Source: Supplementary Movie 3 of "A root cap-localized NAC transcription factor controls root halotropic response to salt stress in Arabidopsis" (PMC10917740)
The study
The authors expose Arabidopsis thaliana seedlings to a salt gradient in split-agar plates and study how roots change growth direction in response to salt (halotropism). They test the part played by the root cap, by SMB (SOMBRERO, a transcription factor located in the root cap) and by the hormone auxin.

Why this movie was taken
It follows auxin response in one living root of the smb-3 mutant (T-DNA insertion in SMB); a companion movie shows the wild type (Col-0). The seedling carries DR5rev:3xVENUS-N7, a fluorescent auxin response reporter, shown here in greyscale. It was moved to split-agar medium with 250 mM NaCl and grows on a vertical plate under a tilted stereo microscope. Single panel. The white arrow, lower right, gives the direction of NaCl diffusion. Pink arrows mark the two sides of the lateral root cap. Images were taken every 2 min; the printed clock, time since the start of salt exposure, runs from 00:00 to 24:40 h. Scale bar 0.5 mm.

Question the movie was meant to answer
In an smb-3 root exposed to a salt gradient, how do the reporter signal on each side of the lateral root cap and the direction of root growth behave over about a day?

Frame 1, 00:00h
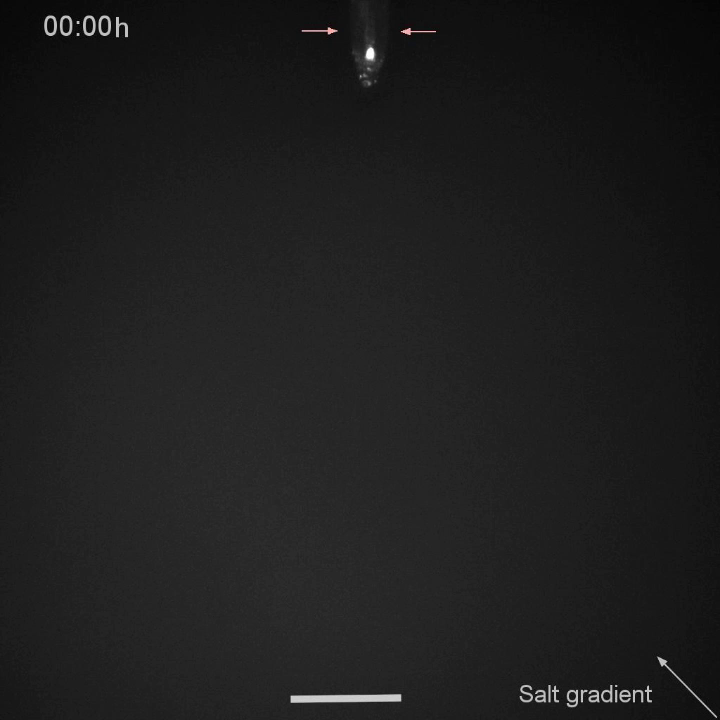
An Arabidopsis root steers by growing faster on one flank than on the other, and auxin is the main signal setting that difference. Auxin arrives at the tip through the vascular tissue, builds up around the quiescent centre and columella, and returns shootward through the lateral root cap and epidermis by AUX1 import and PIN2 export. High auxin slows elongation. In other work on halotropism, the salt-facing side loses PIN2 from its plasma membranes and auxin shifts to the far side, so the root bends away from salt and overrides gravity. SMB normally drives root cap maturation, and smb mutants keep lateral cap cells that differentiate and die abnormally. The experiment asks whether such a cap can still build an auxin asymmetry and turn.

At 00:00 the root points straight down along gravity, with salt due to approach diagonally from below on one side. DR5 response is concentrated in one intense spot just behind the apex, probably the quiescent centre and columella initials, with weaker points in the distal cap. The flanks between the arrows are dim, with no clear difference between them. The nuclear VENUS reporter must be transcribed, translated and matured, so it will trail any auxin change and fade slowly.

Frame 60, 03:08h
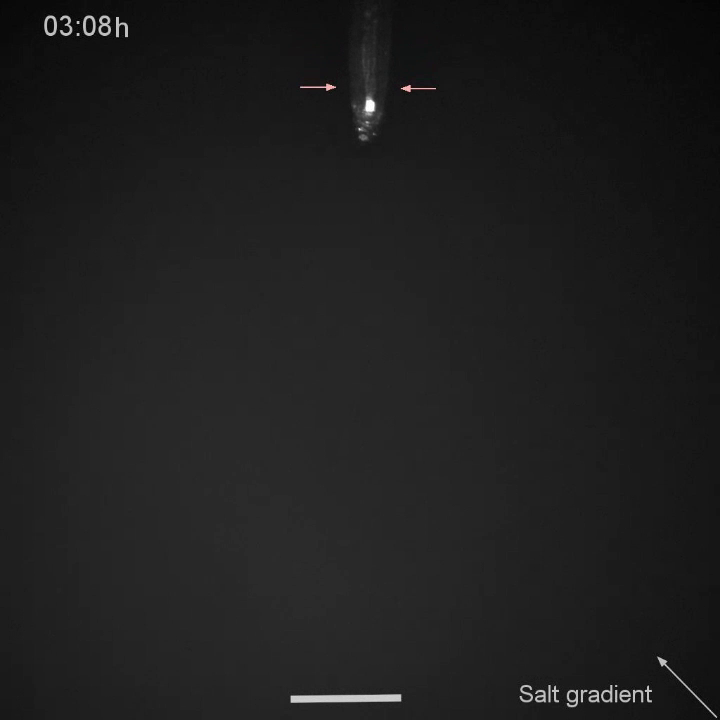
The root keeps growing along gravity and has not begun a clear turn away from salt. Its tip advances about 0.25 mm in three hours, pushed by cells elongating higher up, probably mostly above the visible part. Growth is slowest in the first hour, about 50 µm/h, then nearly doubles and stays steady. That is modest for an Arabidopsis root, and the slow start may be recovery from transfer; an early salt effect cannot be excluded. The extreme tip leans a few micrometres to the far side, too little to call a bend.

The DR5 maximum stays behind the apex, and signal persists in tiers of the distal cap, so the auxin pool at the tip is retained. Faint strands in the newly visible stele are consistent with vascular auxin response. Between the arrows, neither flank clearly outshines the other. Either salt has not yet imposed a strong difference, or an auxin shift is too weak or too recent for the slow VENUS reporter to show.

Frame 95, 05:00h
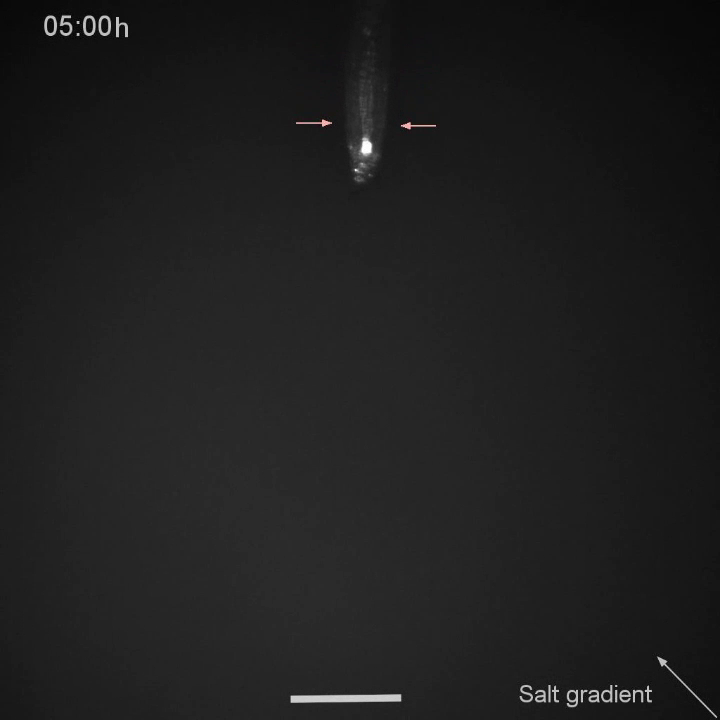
The root keeps elongating at about 100 µm/h, a steady rate close to that of the preceding interval, so salt has not visibly slowed it. The apex drifts only some 10–20 µm away from the salt side over nearly 0.2 mm of downward growth, mostly in the last hour. This could be the start of differential elongation or ordinary wandering of the tip; no distinct bend has formed.

The root still maintains its auxin maximum, since the bright DR5 spot advances with the apex and the distal cap tiers stay labelled. The stele strands are now easier to follow as more root enters view, in keeping with a vascular auxin response. On the far flank, a weak point of signal, perhaps a lateral cap nucleus, sits level with the maximum, but it was already faintly present at 03:08 and does not spread shootward. Between the arrows, both flanks remain dim. After five hours, reporter delay alone is a less convincing reason, so any auxin asymmetry is probably weak, or the salt difference across the tip is still small.

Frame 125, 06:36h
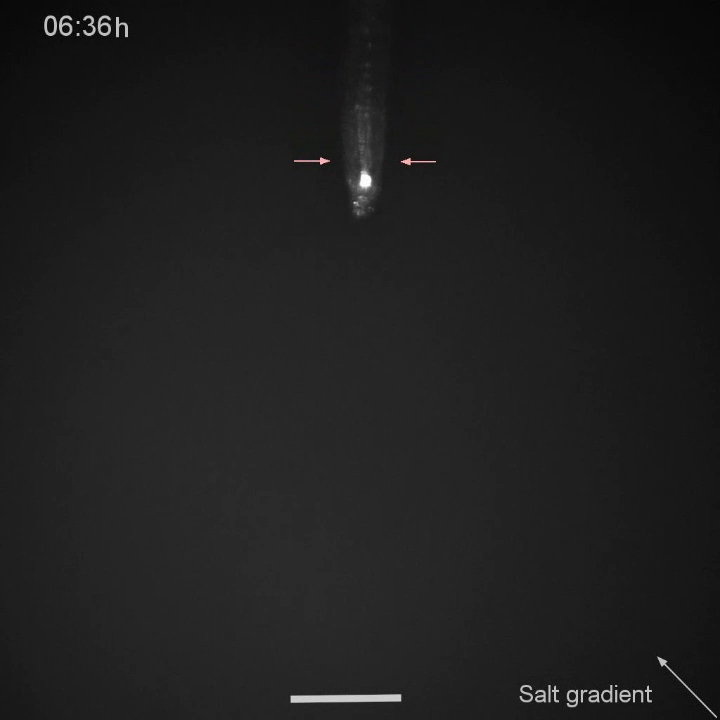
The root keeps elongating straight along gravity at about 95 µm/h, covering roughly 0.15 mm with no measurable slowing. The small drift of the apex away from salt has not continued: tip and DR5 maximum descend almost vertically, so the drift noted at 05:00 looks more like ordinary wandering than the start of a turn. Both flanks must therefore still be elongating at nearly equal rates.

The auxin maximum travels with the apex, so polar transport is still supplying the tip. Paired strands above it are a little clearer, consistent with response in young vascular tissue. The weak point on the far flank persists beside the maximum without spreading shootward, and neither flank between the arrows gains signal. A sustained auxin asymmetry is thus not evident at 6.6 h. This could reflect the abnormal smb-3 cap failing to redirect auxin, but the salt reaching this tip is not measured here and may still be too low.

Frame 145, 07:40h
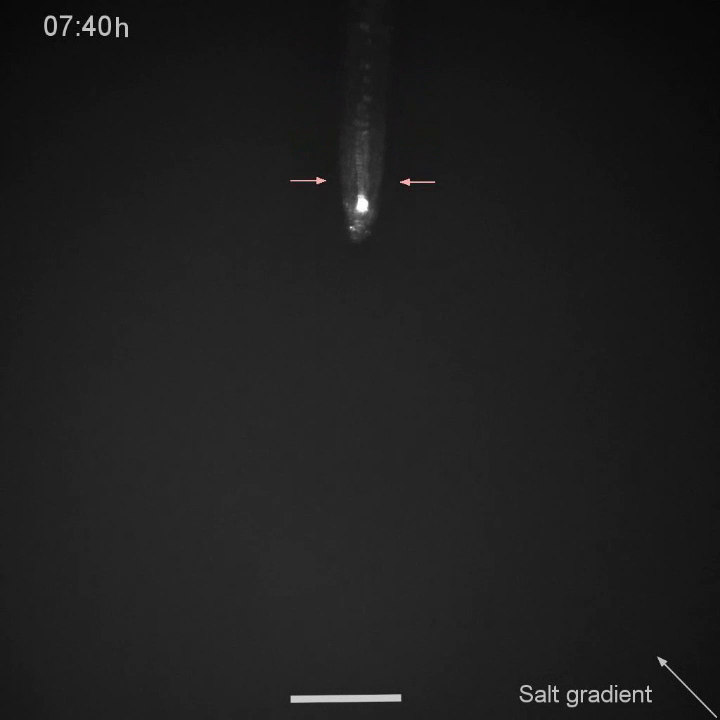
The root is still elongating at about 100 µm/h, so more than seven hours of exposure have not visibly slowed its growth. The apex and DR5 maximum together move about 10–15 µm away from the salt side over roughly 0.11 mm of descent. The small drift that had paused at 06:36 has therefore resumed. This may reflect slightly faster elongation on the salt-facing flank, but no curved zone has formed and ordinary wandering of the tip remains possible.

The auxin response pattern is essentially unchanged: the maximum keeps its place behind the apex, and the distal cap and young stele stay labelled. The weak far-flank point remains beside the maximum, and neither flank between the arrows gains a convincing advantage. If a weak turn is starting, it comes without a reporter asymmetry detectable here. The slight auxin difference it might need could fall below what DR5 resolves, or the drift may not depend on auxin.

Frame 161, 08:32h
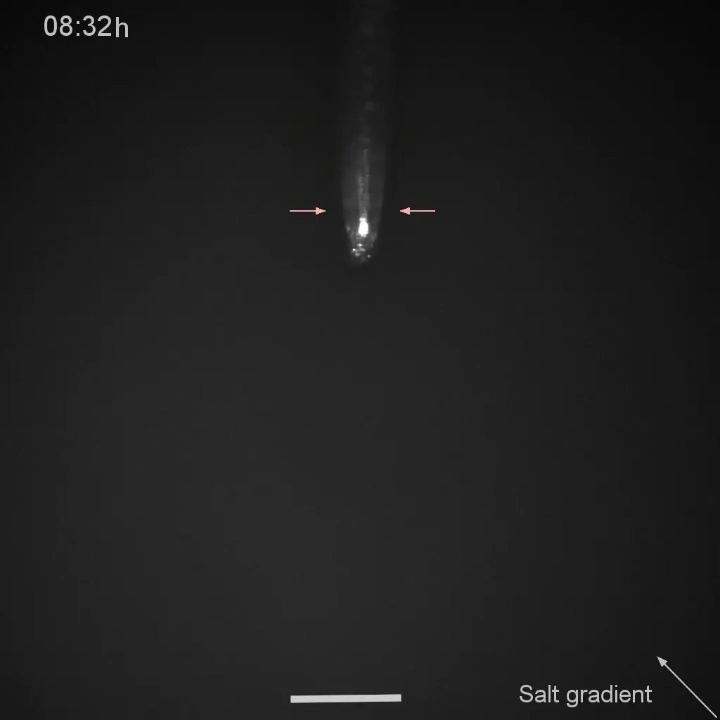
The root keeps growing along gravity, and the possible turn away from salt again fails to build. The apex descends about 100 µm in 52 minutes, but stele spots about 0.9–1 mm behind it, in tissue that has stopped elongating, also move down by 15–20 µm and toward the salt by about 10 µm. The whole root has therefore shifted in view, and growth itself accounts for roughly 95 µm/h, unchanged from before and without sign of salt inhibition. The slight return of the extreme tip toward the salt side is no larger than this bodily shift, so it does not show unequal flank elongation.

A focus change partway through the interval, when the shift begins, sharpens the distal cap nuclei, the maximum and the young stele strands, so their crisper signal should not be read as auxin accumulating. In this plane, weak points also appear on the salt-facing flank beside the maximum, roughly matching the far-flank point. That point is thus poor evidence of one-sided auxin response. Between the arrows both flanks remain dim, consistent with near-symmetrical auxin, although weak differences could still escape this reporter.

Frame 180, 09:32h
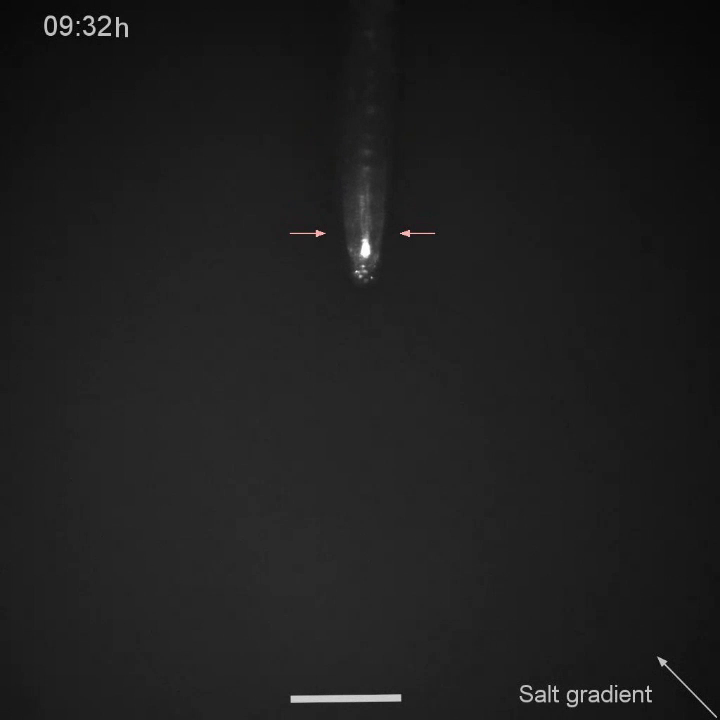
The root continues along gravity and still shows no avoidance of salt. Its apex and DR5 maximum advance about 100 µm in the hour and end roughly 10 µm nearer the salt side, but older stele that has stopped elongating moves sideways by the same amount. The whole root is thus displaced, and the tip has not steered toward the salt; elongation remains nearly equal on the two flanks. Progress seems a little slower in the second half hour, roughly 85–90 against 105 µm/h; this could be early salt or osmotic restraint of expansion, but is too small and short-lived so far to separate from normal variation.

The auxin maximum, distal cap and young stele remain labelled, so auxin supply to the tip probably persists. Weak points flank the maximum on both sides, while the lateral cap between the arrows stays dim and without a convincing bias. At 9.5 h, growth direction and reporter thus agree: no resolvable auxin asymmetry and no bend. Whether the smb-3 cap or low local salt explains this remains open.

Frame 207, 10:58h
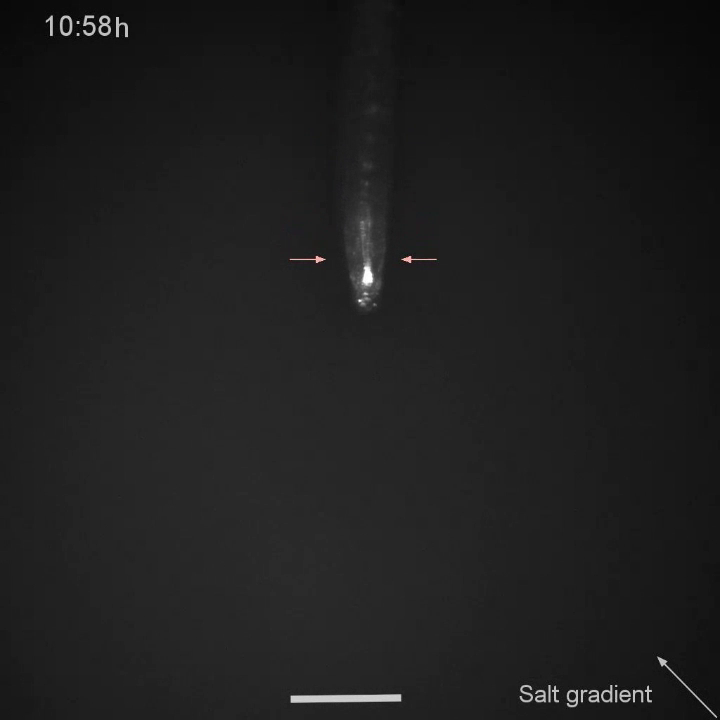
The root keeps growing along gravity and is still not avoiding salt. Over about 120 µm of descent, the apex and DR5 maximum shift together roughly 10 µm to the salt side, but a stele spot in the older, nearly immobile tissue moves sideways about as far. Most of this shift is therefore probably movement of the whole root, with the flanks elongating almost equally and no curved zone forming.

Elongation averages about 85 µm/h and is fairly even, so the slower pace noted late in the last interval has persisted. Mild osmotic or ionic restraint of cell expansion becomes more plausible, but the drop is small and the rate is not far below earlier ones.

The auxin maximum, distal cap and stele strands remain labelled. Weak points persist on both sides of the maximum, and neither flank of the lateral cap gains a sustained lead. By 11 h, this smb-3 root therefore shows no resolvable auxin asymmetry that could drive a turn, though local salt is still unmeasured.

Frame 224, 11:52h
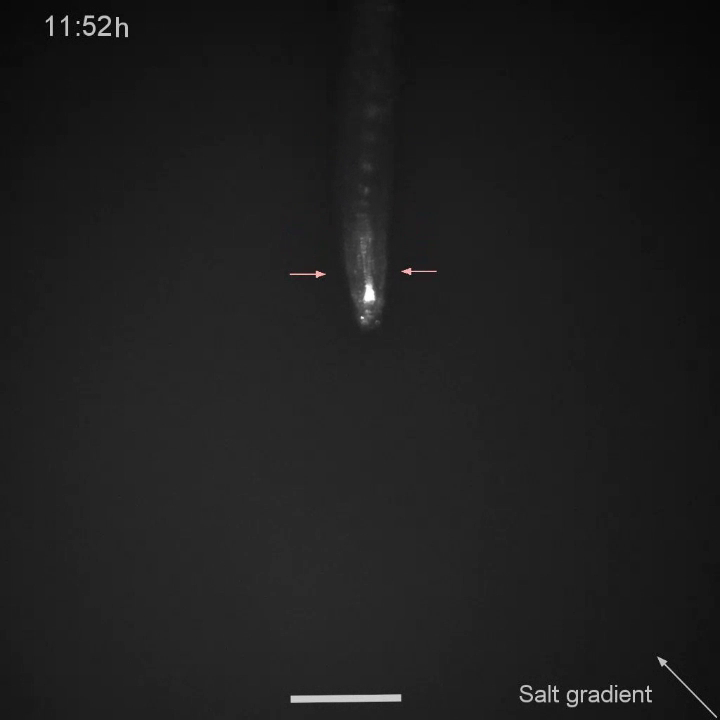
The root keeps elongating along gravity at about 85–90 µm/h and makes no turn away from salt. Its apex and DR5 maximum descend together by about 80 µm, with a salt-ward drift of 10 µm or less. Older stele now holds still, so the drift belongs to the tip, but it is still compatible with wandering. The even pace weakens the suggestion of progressive salt restraint.

The stele now shows where growth arises. Two labelled spots, probably vascular nuclei, move apart: the one roughly 650 µm from the tip barely moves, while the next one tipward advances about 30 µm. Most tip displacement therefore comes from expansion within the visible apical 0.6–0.7 mm.

The maximum, cap and young stele remain labelled, although one distal cap nucleus on the salt side blurs and weakens; it may be leaving the focal plane, dying or losing auxin response. On the far flank, one point about 0.1 mm behind the maximum becomes brighter and travels with the tip, probably a lateral cap or epidermal nucleus. Its counterpart position on the salt side does not change. A single nucleus in one focal plane is weak evidence of higher auxin on that side, and the root does not bend with it.

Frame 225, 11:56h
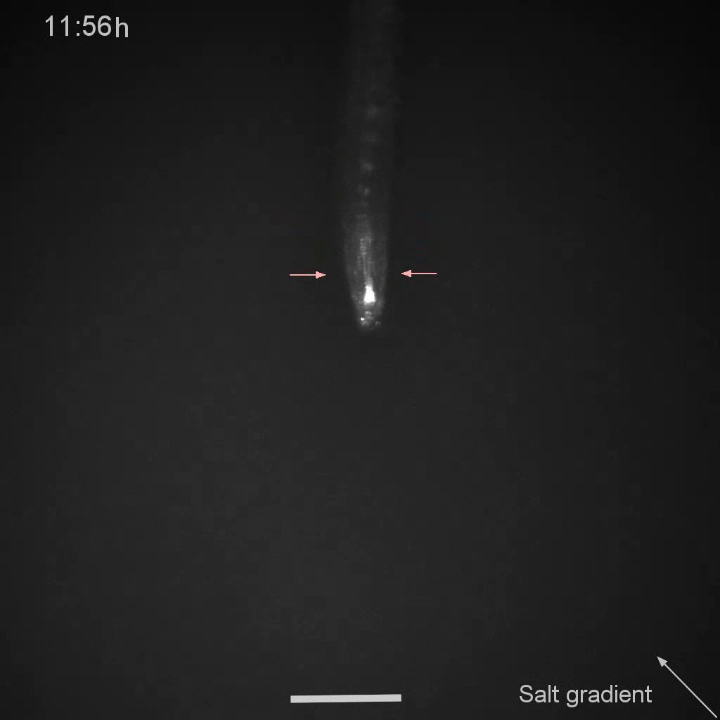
The root continues its steady growth along gravity, with no new behaviour in these four minutes. The apex, distal cap nuclei and DR5 maximum advance together by about 6 µm, as expected at the earlier 85–90 µm/h, though the step is too small to give an independent rate. They show no measurable sideways shift, so the slight salt-ward drift is neither extended nor reversed.

The auxin response keeps its arrangement: a strong maximum behind the apex, labelled distal cap and young stele, and dim flanks. The far-flank point stays visible without spreading shootward. Four minutes is too short for the VENUS reporter to reveal a new auxin shift, so this unchanged pattern reflects earlier auxin levels and neither supports nor excludes a redistribution beginning now.

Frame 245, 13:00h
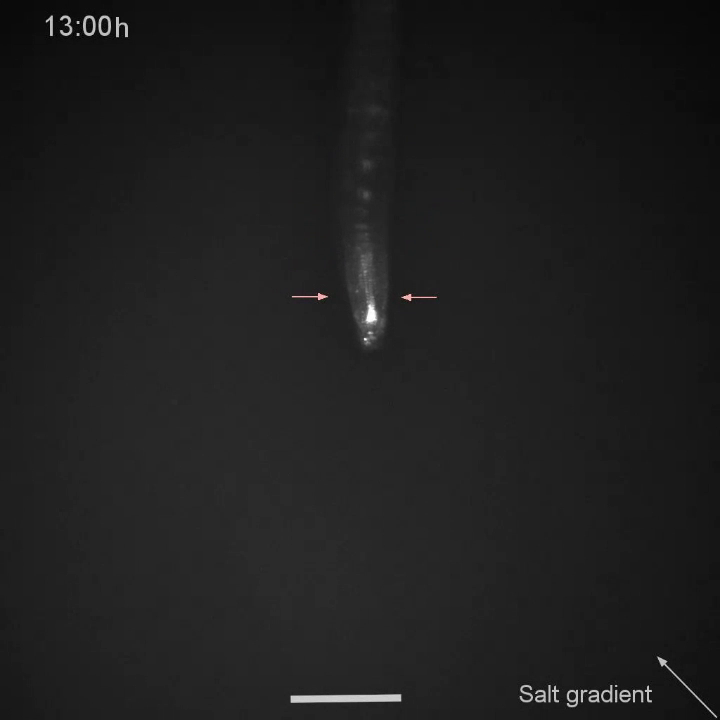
The root keeps extending along gravity and has still not begun to turn away from salt. Its apex and DR5 maximum advance about 85–90 µm in 64 minutes, with perhaps 5–10 µm of salt-ward drift. Elongation eases from roughly 85 µm/h in the first half to 70–75 µm/h in the second. Salt or osmotic restraint is possible, but so small a dip may be normal variation.

Stele cells again show where extension arises. Of two labelled spots, about 620 and 730 µm from the tip at the start, the upper one stays almost still while the lower advances about 20 µm. Most displacement thus comes from expansion tipward of the lower spot, with a smaller share between the two.

The far-flank point near the arrow reaches its brightest and rides along about 0.1 mm behind the maximum, while the matching salt-side position stays unchanged. It remains a single nucleus, does not grow into a file, and overall flank signal stays equal, so any auxin difference has not visibly unbalanced elongation. In the distal cap, the fading salt-side nucleus disappears by about 12:25 and does not return when focus improves. That cell may have died, been shed or lost auxin response. The maximum and young stele stay labelled.

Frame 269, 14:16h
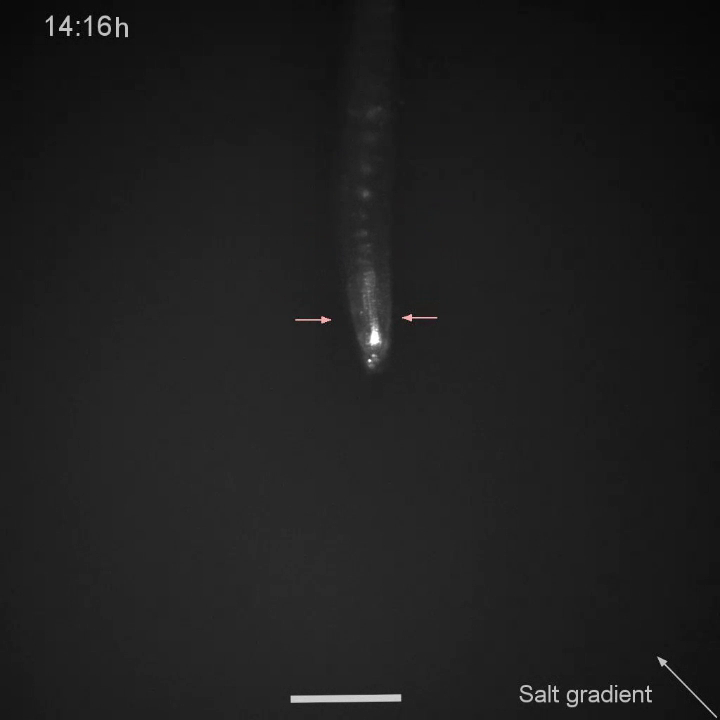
The root keeps growing mainly along gravity and still does not avoid salt. Its apex and DR5 maximum descend together by about 105 µm in 76 minutes, a steady 80–85 µm/h, so the slowing late in the last interval did not deepen. Both also shift some 15 µm toward the salt while older stele stays in place. With this drift now continued for about three hours, random wandering is a less complete explanation: the apical part has a slight salt-ward lean of just under 10°, opposite to halotropism. Slightly unequal flank elongation or a small circumnutation-like swing could produce it.

The growth zone moves on with the tip. The stele spot that was still advancing by 13:00 is now stationary, about 0.8 mm from the apex, so its tissue has probably finished elongating, while labelled stele tiers tipward of it spread apart as their cells expand.

The far-flank point that stood out by 13:00 now fades to about the level of the opposite flank, so its brightening was temporary. No clear auxin response bias accompanies the lean; higher auxin on the far flank would in any case have favoured bending the other way.

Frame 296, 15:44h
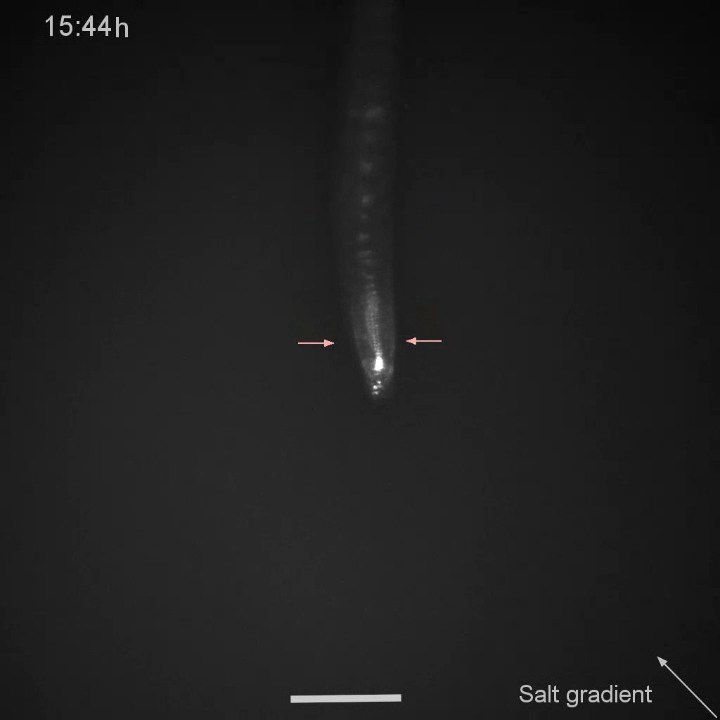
The root's growth axis now leans consistently toward the salt, opposite to halotropism. Over 88 minutes the apex and DR5 maximum descend about 115 µm at a steady 80 µm/h and drift about 20 µm salt-ward, a path some 10° off vertical. A gentle curve, convex on the far side, runs through the visible root. The far flank has therefore probably elongated slightly more than the salt-facing one. A slow circumnutation-like swing or weak gravitropic correction could allow this; one root cannot show attraction to salt.

Stele beyond about 0.75 mm from the tip has essentially finished elongating. The spot that had stopped by 14:16 changes outline, and its brightest part sits 15–20 µm tipward late in the interval, but the next spots on either side do not move with it. This fits reporter shifting among neighbouring nuclei or focal depths better than renewed extension. Tiers within about 0.65 mm of the tip continue to separate.

The maximum, distal cap and young stele stay labelled. The temporary far-flank point is no longer prominent, and faint signal outlines both cap flanks without a marked bias, so any auxin difference behind the lean is below what DR5 resolves here.

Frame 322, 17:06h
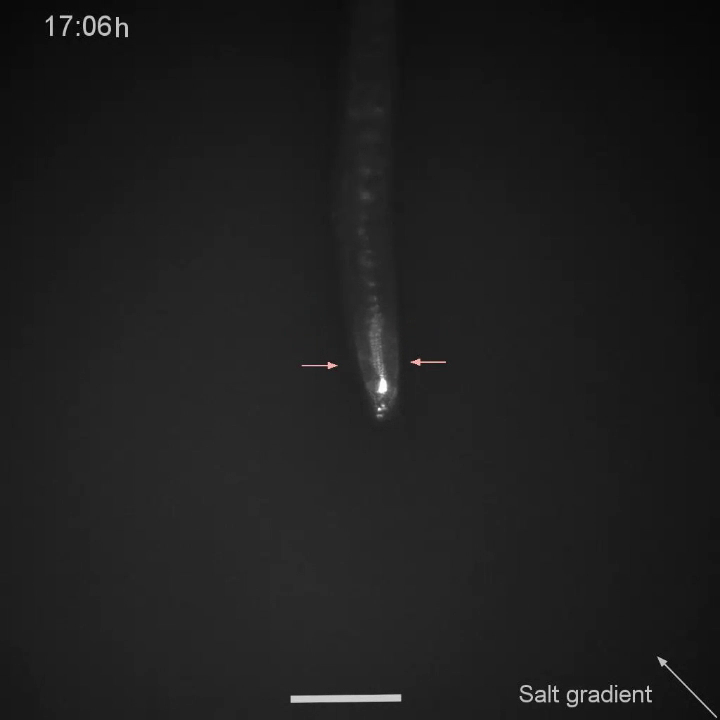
The root holds its slight salt-ward course, still opposite to halotropism, but does not turn further. The apex and DR5 maximum descend about 100 µm and drift 15–20 µm toward the salt, again roughly 10° or less off vertical. The convex far-flank curve is clearer and now lies farther behind the tip, so elongation has probably fixed an earlier flank difference in tissue that has stopped growing, while the new apical part grows nearly straight.

Elongation averages about 75 µm/h, easing from roughly 80 to 70. Mild salt or osmotic restraint is possible, but so small a change may be normal variation. Labelled stele spots beyond about 0.7 mm from the tip stay in place, while a tier about 0.54 mm from the tip at the start advances about 30 µm, so nearly all displacement arises in the younger tissue.

The auxin maximum, distal cap and young stele stay labelled, and the faint flank signals differ by only about a tenth. At 17 h, the lean therefore has no auxin asymmetry that this reporter clearly resolves.

